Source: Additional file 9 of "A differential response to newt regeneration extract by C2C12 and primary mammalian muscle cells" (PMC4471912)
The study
The authors prepare protein extract from early regenerating forelimbs of the newt Notophthalmus viridescens and test its effects on cultured mouse muscle, both the C2C12 line and primary cells from mouse hindlimb. They examine differentiation, cell cycle state and the form of multinucleated myotubes.

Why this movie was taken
It follows primary muscle cells by live imaging after treatment. Primary myotubes were filtered to remove most myoblasts, plated on a coated dish (collagen or sodium hyaluronate), and those with three or more nuclei were microinjected with newt extract (fraction above 30 kDa) mixed with a GFP plasmid as tracer, then moved to medium with 10% serum. The frames are a single greyscale transmitted-light view, apparently phase contrast; no GFP colour is seen in the two frames checked. Methods give one image every 15 min; start time and scale are not stated for this file. White arrows are drawn on the last frame; the movie caption does not explain them.

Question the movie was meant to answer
What happens over time to the shape and integrity of a primary myotube injected with newt extract?

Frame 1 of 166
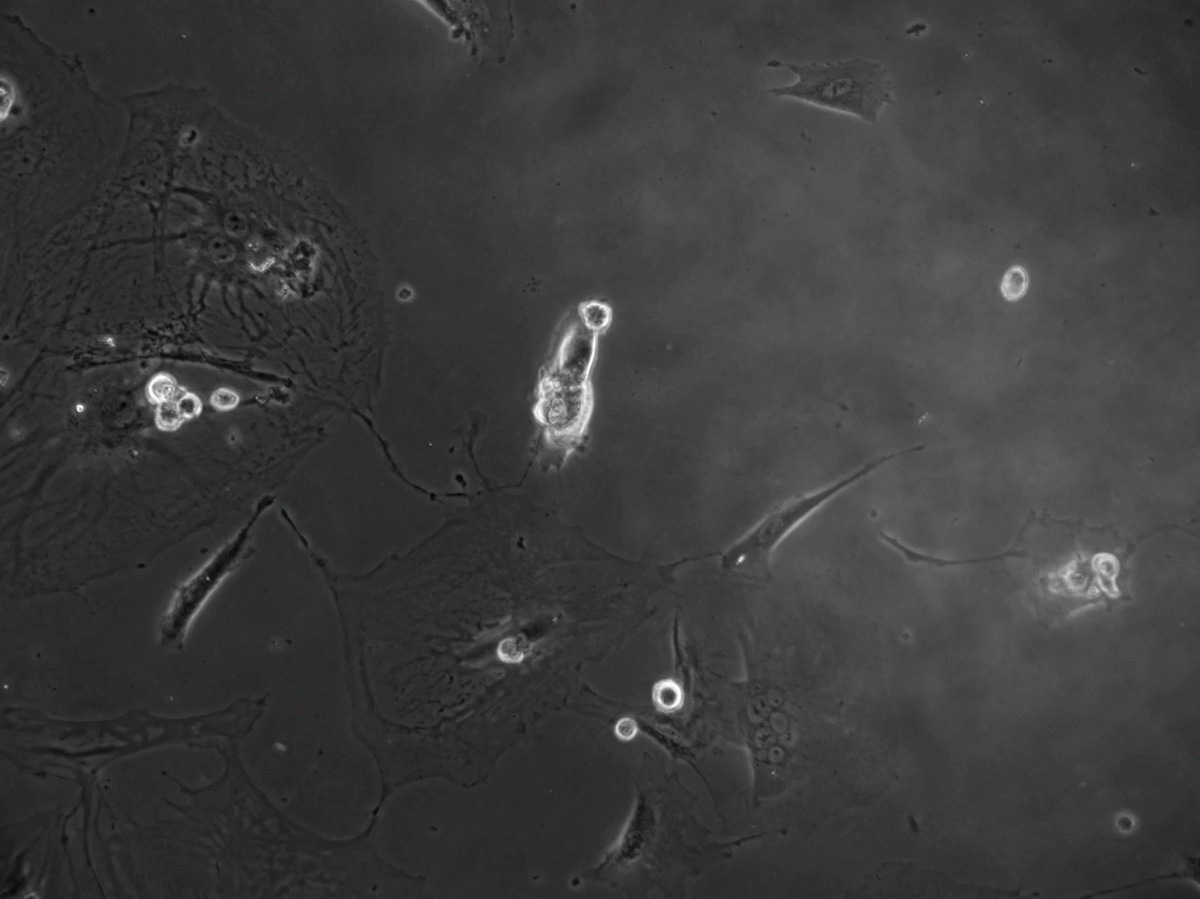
Primary mouse myotubes are syncytia: mononucleated myoblasts leave the cell cycle, fuse and pool their nuclei in one cytoplasm, where a contractile and microtubule cytoskeleton maintains the cell's form. In mammals this state is normally stable, whereas newt muscle fibres can fragment into mononucleated cells during limb regeneration. The experiment asks whether protein from regenerating newt limb, injected into a mouse myotube, can disturb that stability, making it shrink, split, shed cells or die.

At the start, the culture is sparse and mixed. Several cells are spread very thin, with fibrous streaks that are probably actin bundles, and one below the centre holds a tight cluster of round nuclei with nucleoli, so it is a multinucleated myotube that has flattened rather than stayed tubular. Narrow spindle cells are probably myoblasts or fibroblasts left after filtering. Fine beaded processes run from the broad cells toward neighbours, either exploratory extensions or tethers left by retraction. The thick, refractile elongated cell in the middle has pulled up from the substrate, which suggests contraction or stress, and the small bright spheres are rounded cells, dying or poorly attached. With no visible GFP, the injected myotube cannot yet be identified, and no fragmentation can be claimed from one frame.

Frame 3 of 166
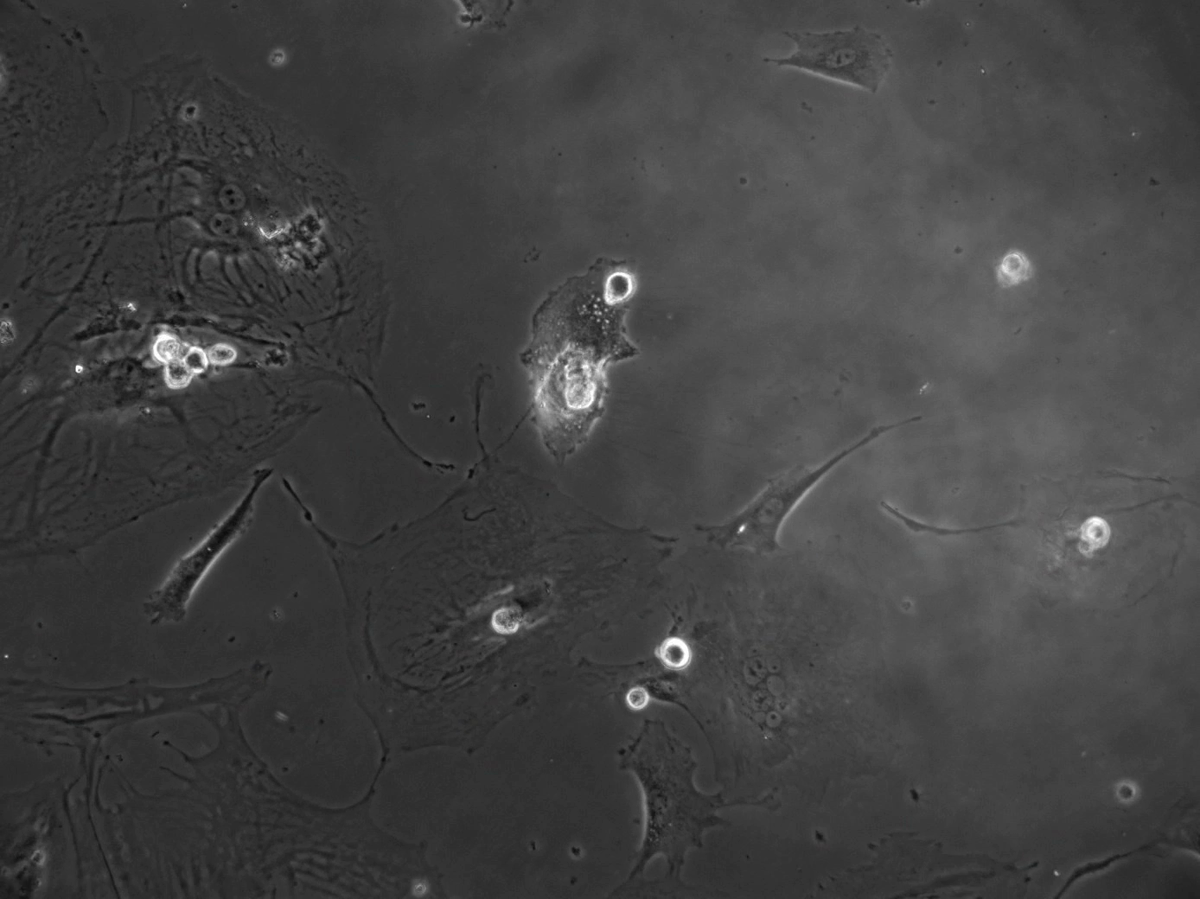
The cells are re-adhering and spreading, not breaking up. Within about 30 minutes, if the 15-minute interval applies, the refractile central cell flattens in steps and pushes out a broad, ruffled lamella with angular corners, leaving thick, bright material only over its middle. That corrects my emphasis on contraction or stress: it was more likely recovering from a compact state after handling or injection. The narrow cell below also widens into a flat, multi-cornered sheet, so the response is not unique to one cell. Fresh serum could drive this through Rac- and Arp2/3-dependent actin growth at the edge with new integrin adhesions, though none of these is labelled.

The long process from the upper broad cell loses its continuity with the branched process near the central cell, leaving a gap, so this contact was a fragile tether; its breaking is not myotube fragmentation. The flattened myotube keeps its nuclei clustered and shows no split.

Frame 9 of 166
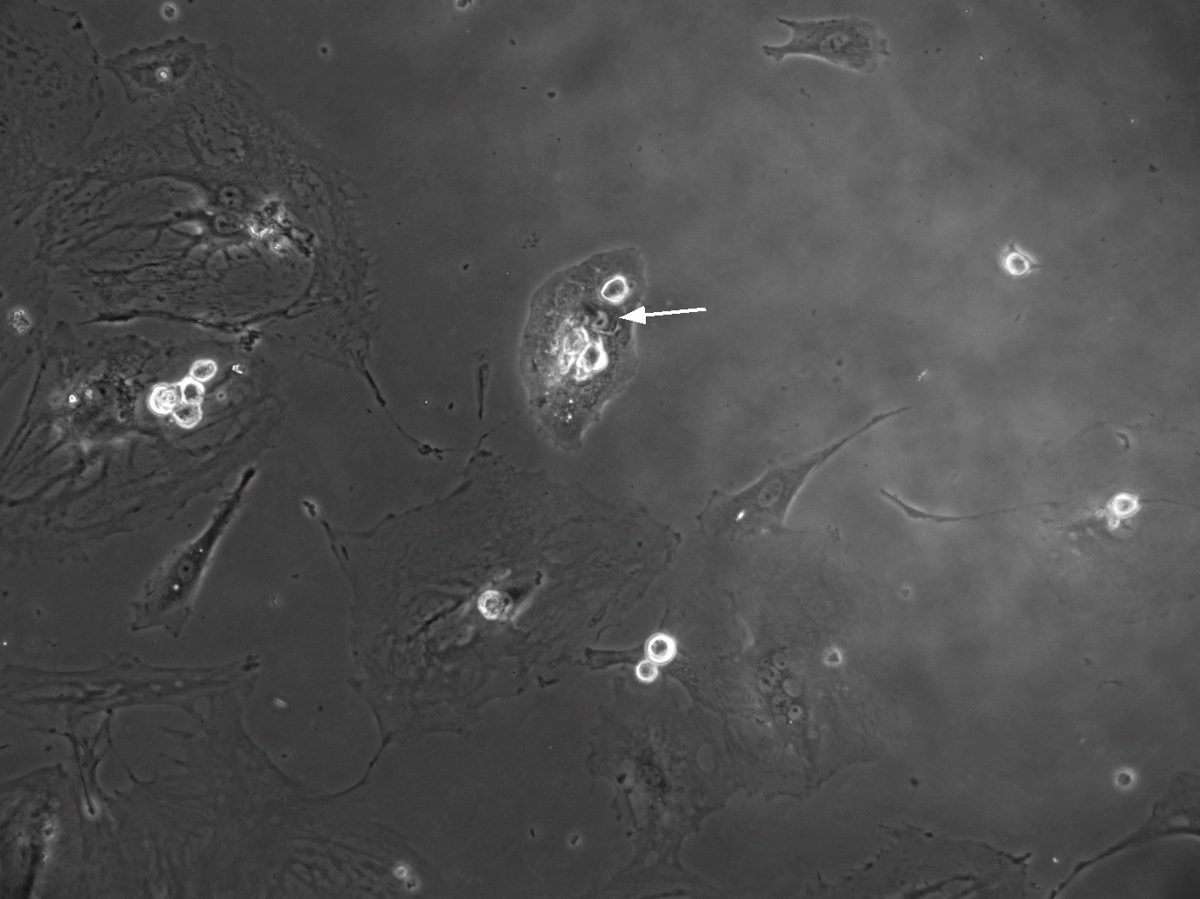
The central cell is still spreading and shows no split: its angular corners fill in to a smooth, oval, thin margin over about 90 minutes, if the 15-minute interval applies. As the cytoplasm thins, a round profile with a dark centre, probably a nucleus with its nucleolus, shows beside the thick core. The authors' arrow appears there at frame 7, so this is probably the injected myotube. Its nuclear number is still hidden by refractile bodies, perhaps rounded cells or debris on top. Adhesion and branched actin growth probably outpace contraction.

Its tether to the branched process fades. One correction: the gap I called a broken contact is re-bridged by a fine thread within a frame or two, so that process can still extend.

Neighbours also flatten, arguing against an extract-specific effect. A small cell with its own nucleus becomes distinct at the upper broad cell's edge around frame 8, more likely crawling out from above or below than budding off.

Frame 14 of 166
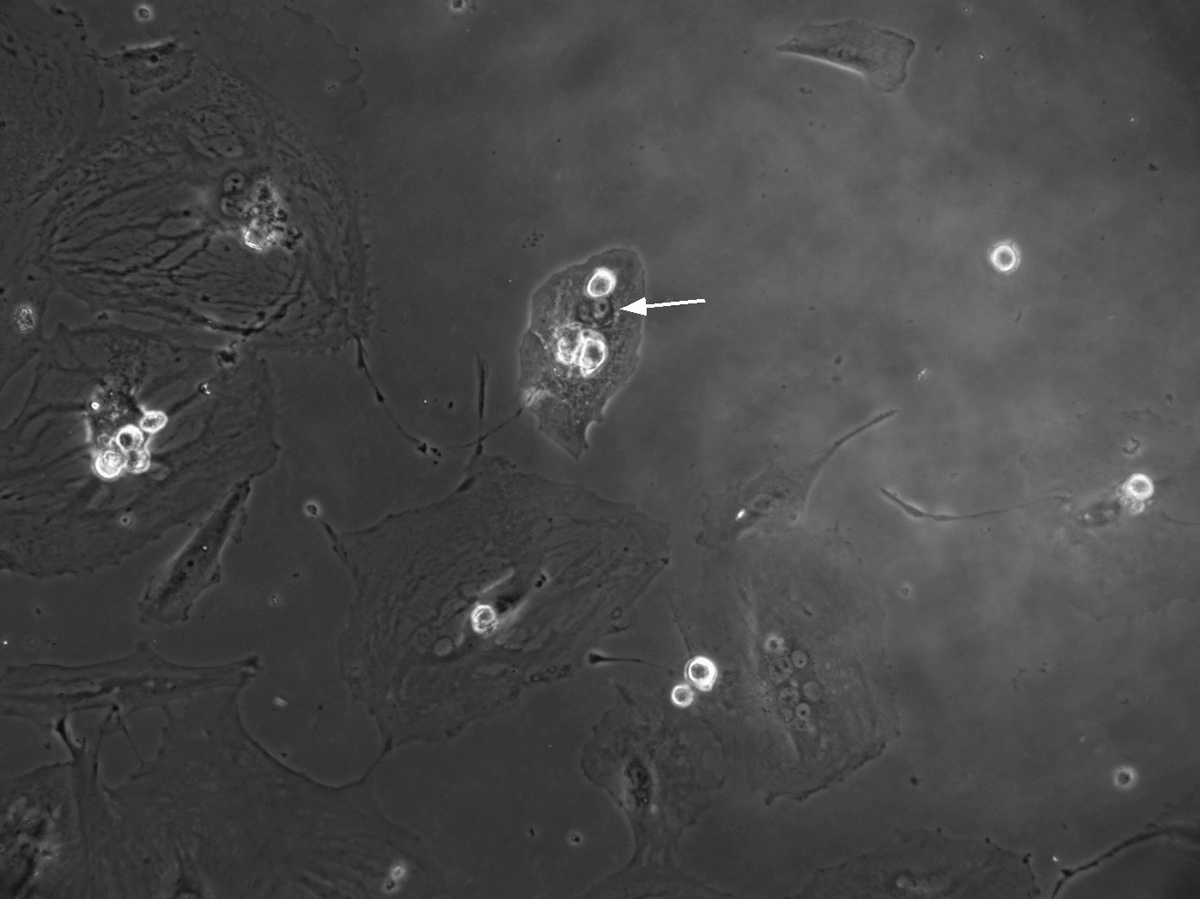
The arrowed central cell has stopped expanding and stays one continuous sheet: its outline barely changes while the lower end draws into a point with a concave side, as expected where actomyosin tension pulls between fixed adhesions. A second small profile with a dark centre now sits beside the first at the arrow, so the cell holds at least two probable nuclei. From frame 11 to 14 a bright, fibrous strand runs from the refractile bodies to the lower flank, exactly where the fine thread to the branched process attaches, so the tether I called fading is again joined and probably bears tension.

On the broad cell at left, the cluster of refractile spheres moves steadily toward the dark granular perinuclear region while the opposite margin advances. Rearward actin flow under attached dead cells or debris would explain this, though drift or crawling cannot be excluded. By analogy, the spheres on the arrowed cell may also be passengers, not fragments.

The flattened myotube at lower right now shows roughly half a dozen nuclei grouped in shared cytoplasm, its lower edge advancing: still a syncytium, with no cleavage.

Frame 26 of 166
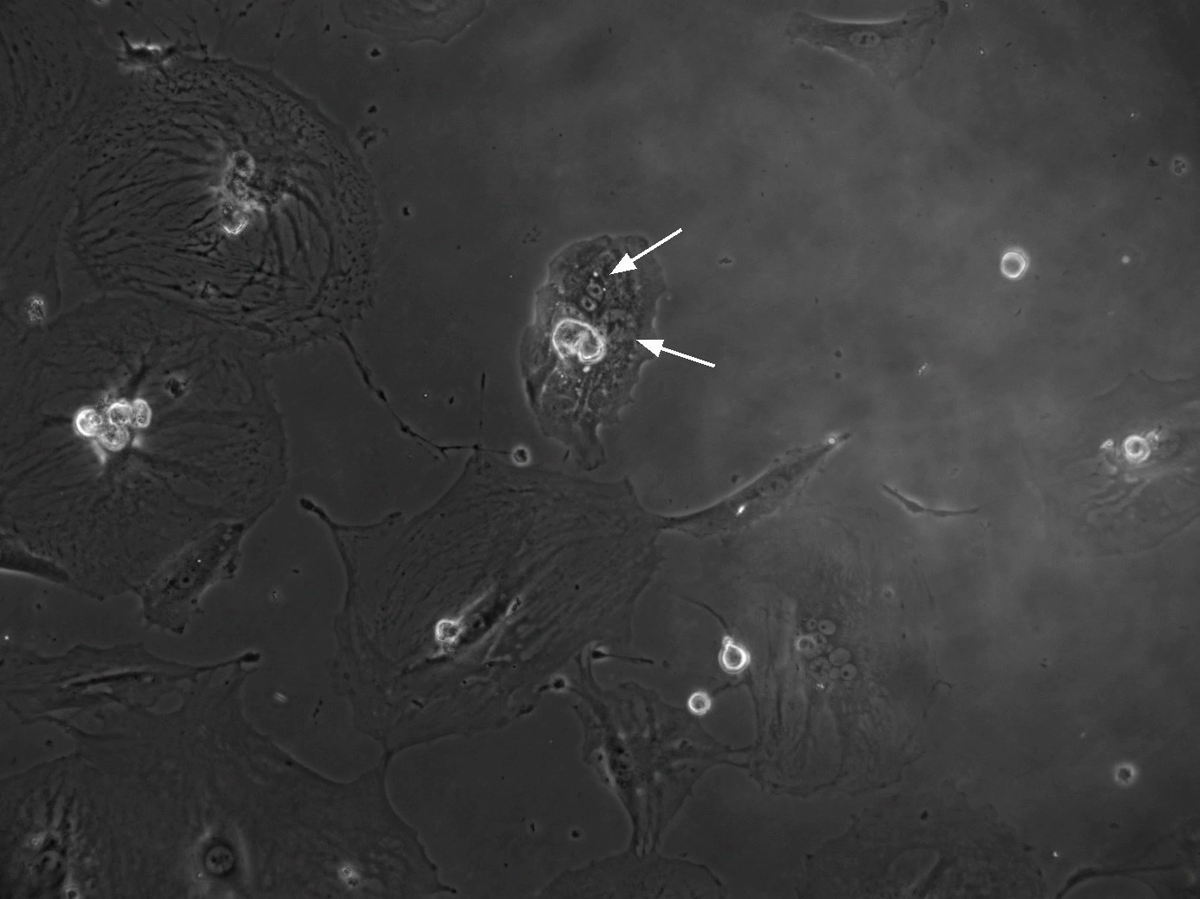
The arrowed cell now shows itself to be multinucleated, and it stays whole. Over about three hours at the assumed interval, its upper refractile sphere slides down to join the lower pair, leaving two small round nuclei, each with one dark nucleolus, at the upper arrow. At the lower arrow a much larger, curved outline with about three nucleoli appears around frames 18 to 24: one lobed nucleus, or several pressed together. These were probably hidden rather than newly made, since no mitotic figure or furrow appears. The sphere's travel across an intact sheet supports the passenger reading; rearward actin flow could carry it, as on the broad left-hand cell, where the spheres also gather near the centre.

The thread to the branched process breaks: the bright strand at its foot reaches the margin at frame 15, and by frame 16 the thread has let go with a refractile bead on its tip. The tether probably pulled off a little cytoplasm, far too small to hold a nucleus. Afterwards the margin turns scalloped and the cytoplasm more granular.

Below, a spindle cell makes contact with the broad neighbour and draws in its tail, but fusion is not shown. The lower-right myotube keeps its nuclei clustered.

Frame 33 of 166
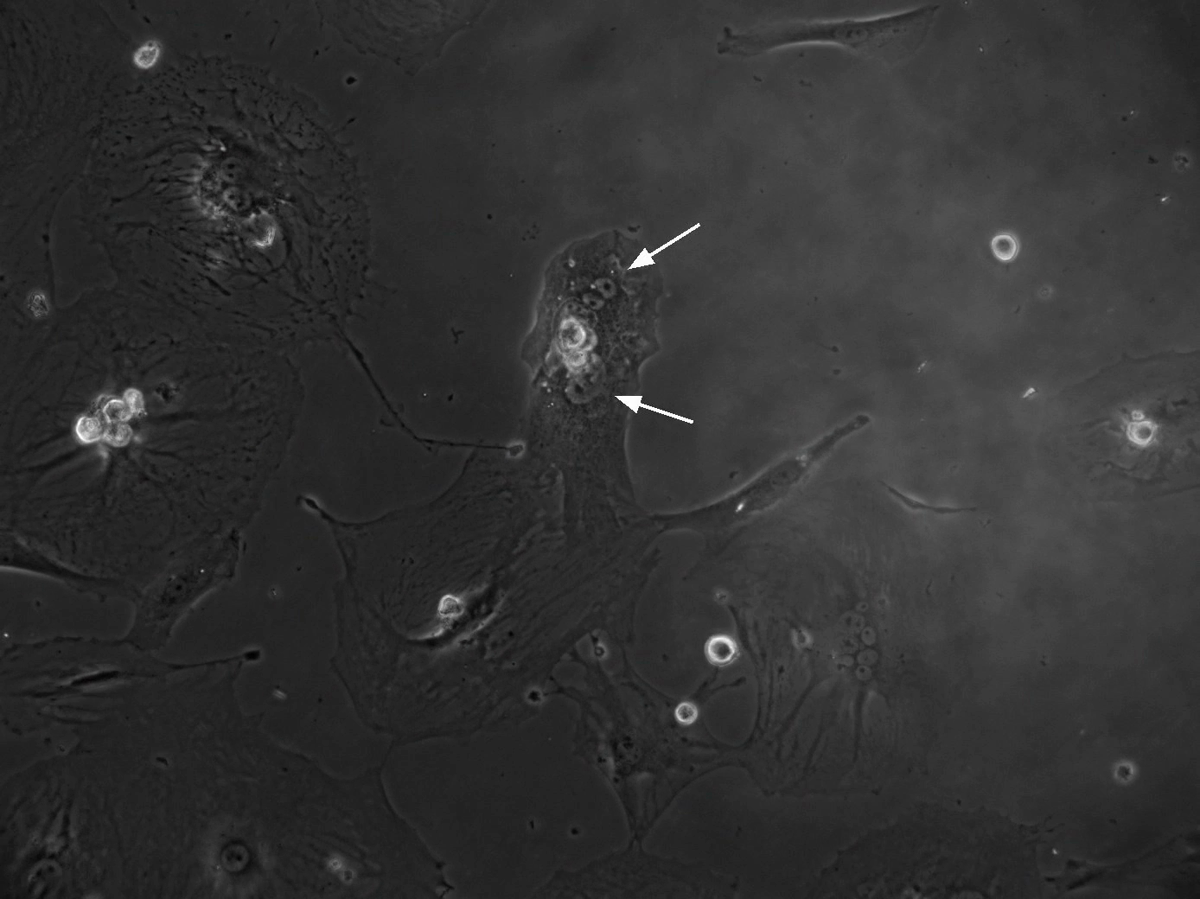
The arrowed myotube goes from holding its ground to reaching out: its pointed lower end widens and meets the broad neighbour below around frames 27 to 29, then settles as a wide bridge with a smooth, concave free edge. That edge suggests shared tension between adhesions, while streaks running into the neighbour suggest overlapping lamellae. Phase contrast cannot distinguish overlap from fusion.

Within the myotube, the large lobed nucleus slides from the flank of the refractile bodies to a place below them, and the lower arrow follows it, while the two small nuclei stay above and grow in outline. Microtubule motors or cytoplasmic flow toward the new extension could carry it. In salamander fibres, nuclei also gather into local groups before fragments separate (PMC509293). Separated nuclei are not separated cells: the cytoplasm stays continuous, with no furrow. Against the bodies a third profile with two nucleoli lies under its own arched outline, so a separate cell may be sitting here.

A refractile body briefly extends a lobe, and a loose round cell near the lower-right myotube repeatedly blebs. Some bodies I called passengers or debris may therefore be living or dying cells with active cortices.

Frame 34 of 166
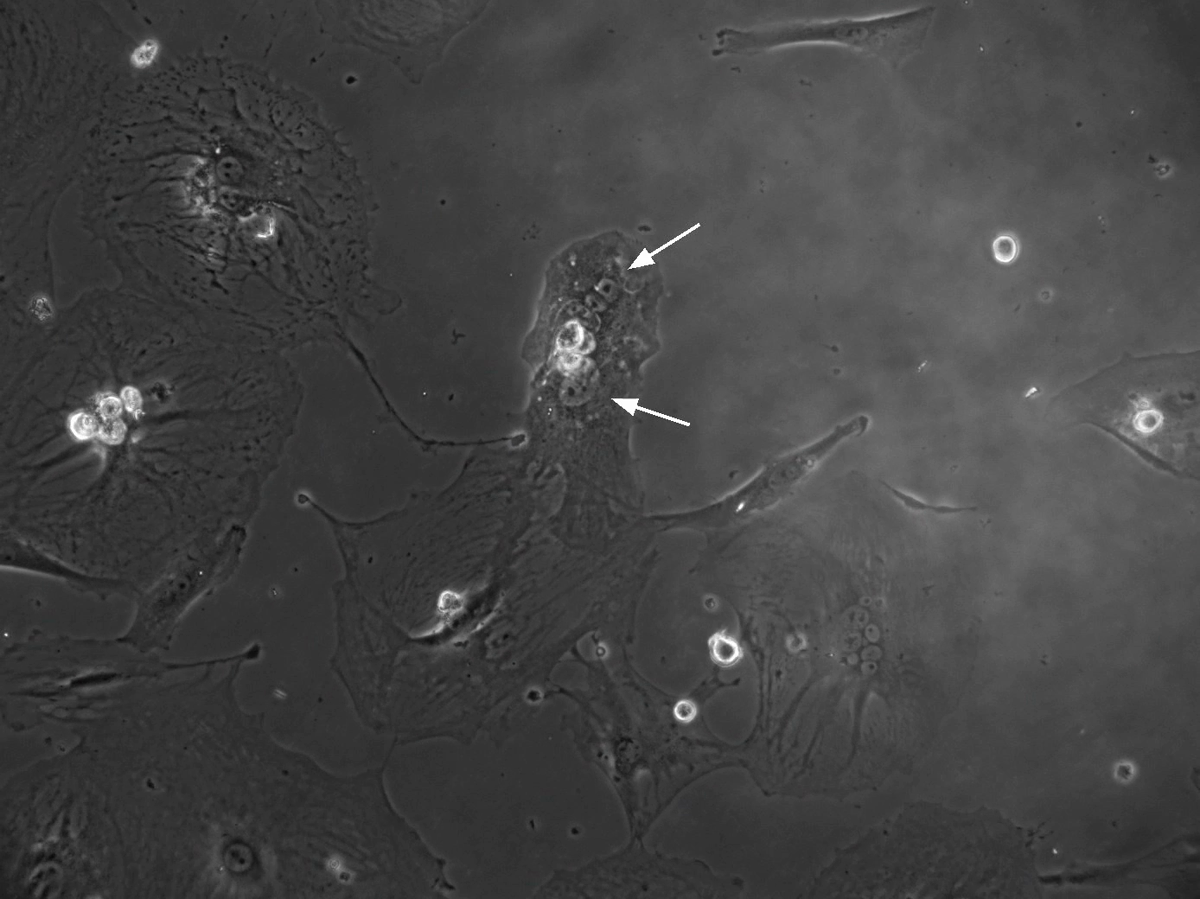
The arrowed myotube holds steady over this single interval. Its round profiles, probably nuclei, stay above and below the refractile bodies, and the broad extension still bridges to the lower neighbour, with no constriction between the two groups. The separation of its nuclei has therefore not progressed to division of the cytoplasm.

The clearest change is in an unarrowed cell at the right edge of the field. It appears to pull in its lower lamella, leaving bare substrate under a smooth, concave, thickened margin, while its upper edge and the sphere near its centre stay almost in place. Such one-sided withdrawal suggests that adhesions released below and actomyosin drew the edge tight, perhaps as the cell repolarised. Contrast also rises across the field, so part of the edge's new sharpness may be focus or illumination. Retraction is therefore not limited to the arrowed cell.

The loose round cell beside the lower-right myotube still changes outline, consistent with continued blebbing.

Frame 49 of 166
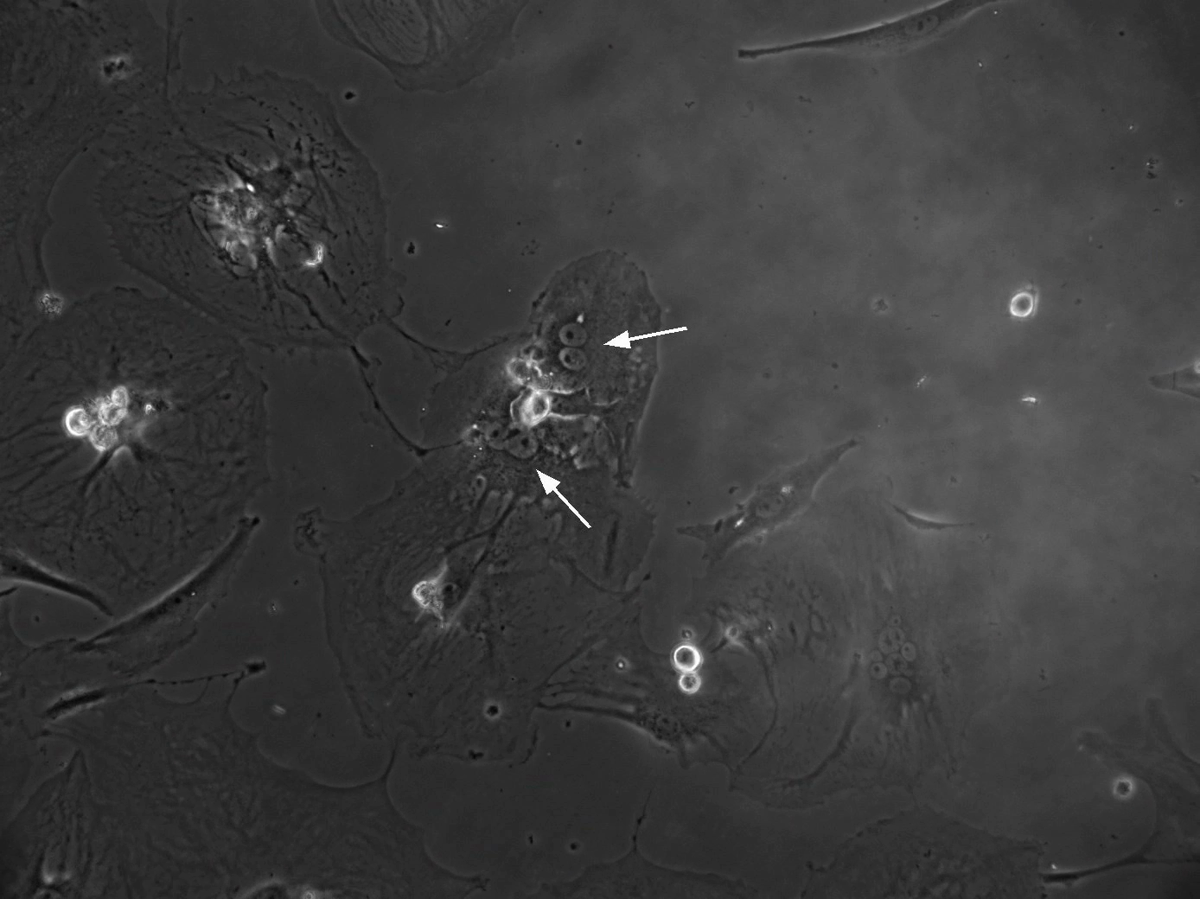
A dark band now crosses the arrowed myotube between its upper and lower nuclei, more likely an arm of a cell lying on it than a partition of the syncytium itself. From about frame 37 folds grow out of the refractile bodies toward the free margin. By frame 40 they enclose a dark strip with a bright edge on each side, which persists to frame 49, when it nears the margin and the flank there draws into a point. Two parallel edges around denser material fit a thick process over a thin sheet; a true cleft should open onto bare substrate, and none does. Opposed actomyosin pull dividing the syncytium remains possible.

The two upper nuclei keep intact outlines, and their projected area nearly doubles since frame 33, as expected when nuclei flatten in a spreading cell (PMC4177564). Below the band lies one lobed outline with about three nucleoli, either a single large nucleus or tightly apposed ones. No mitotic figure appears.

The spindle cell withdraws its tail from the lower neighbour by frame 41, so that contact was reversible. The lower-right myotube keeps its nuclei clustered; whether it was injected is unknown.

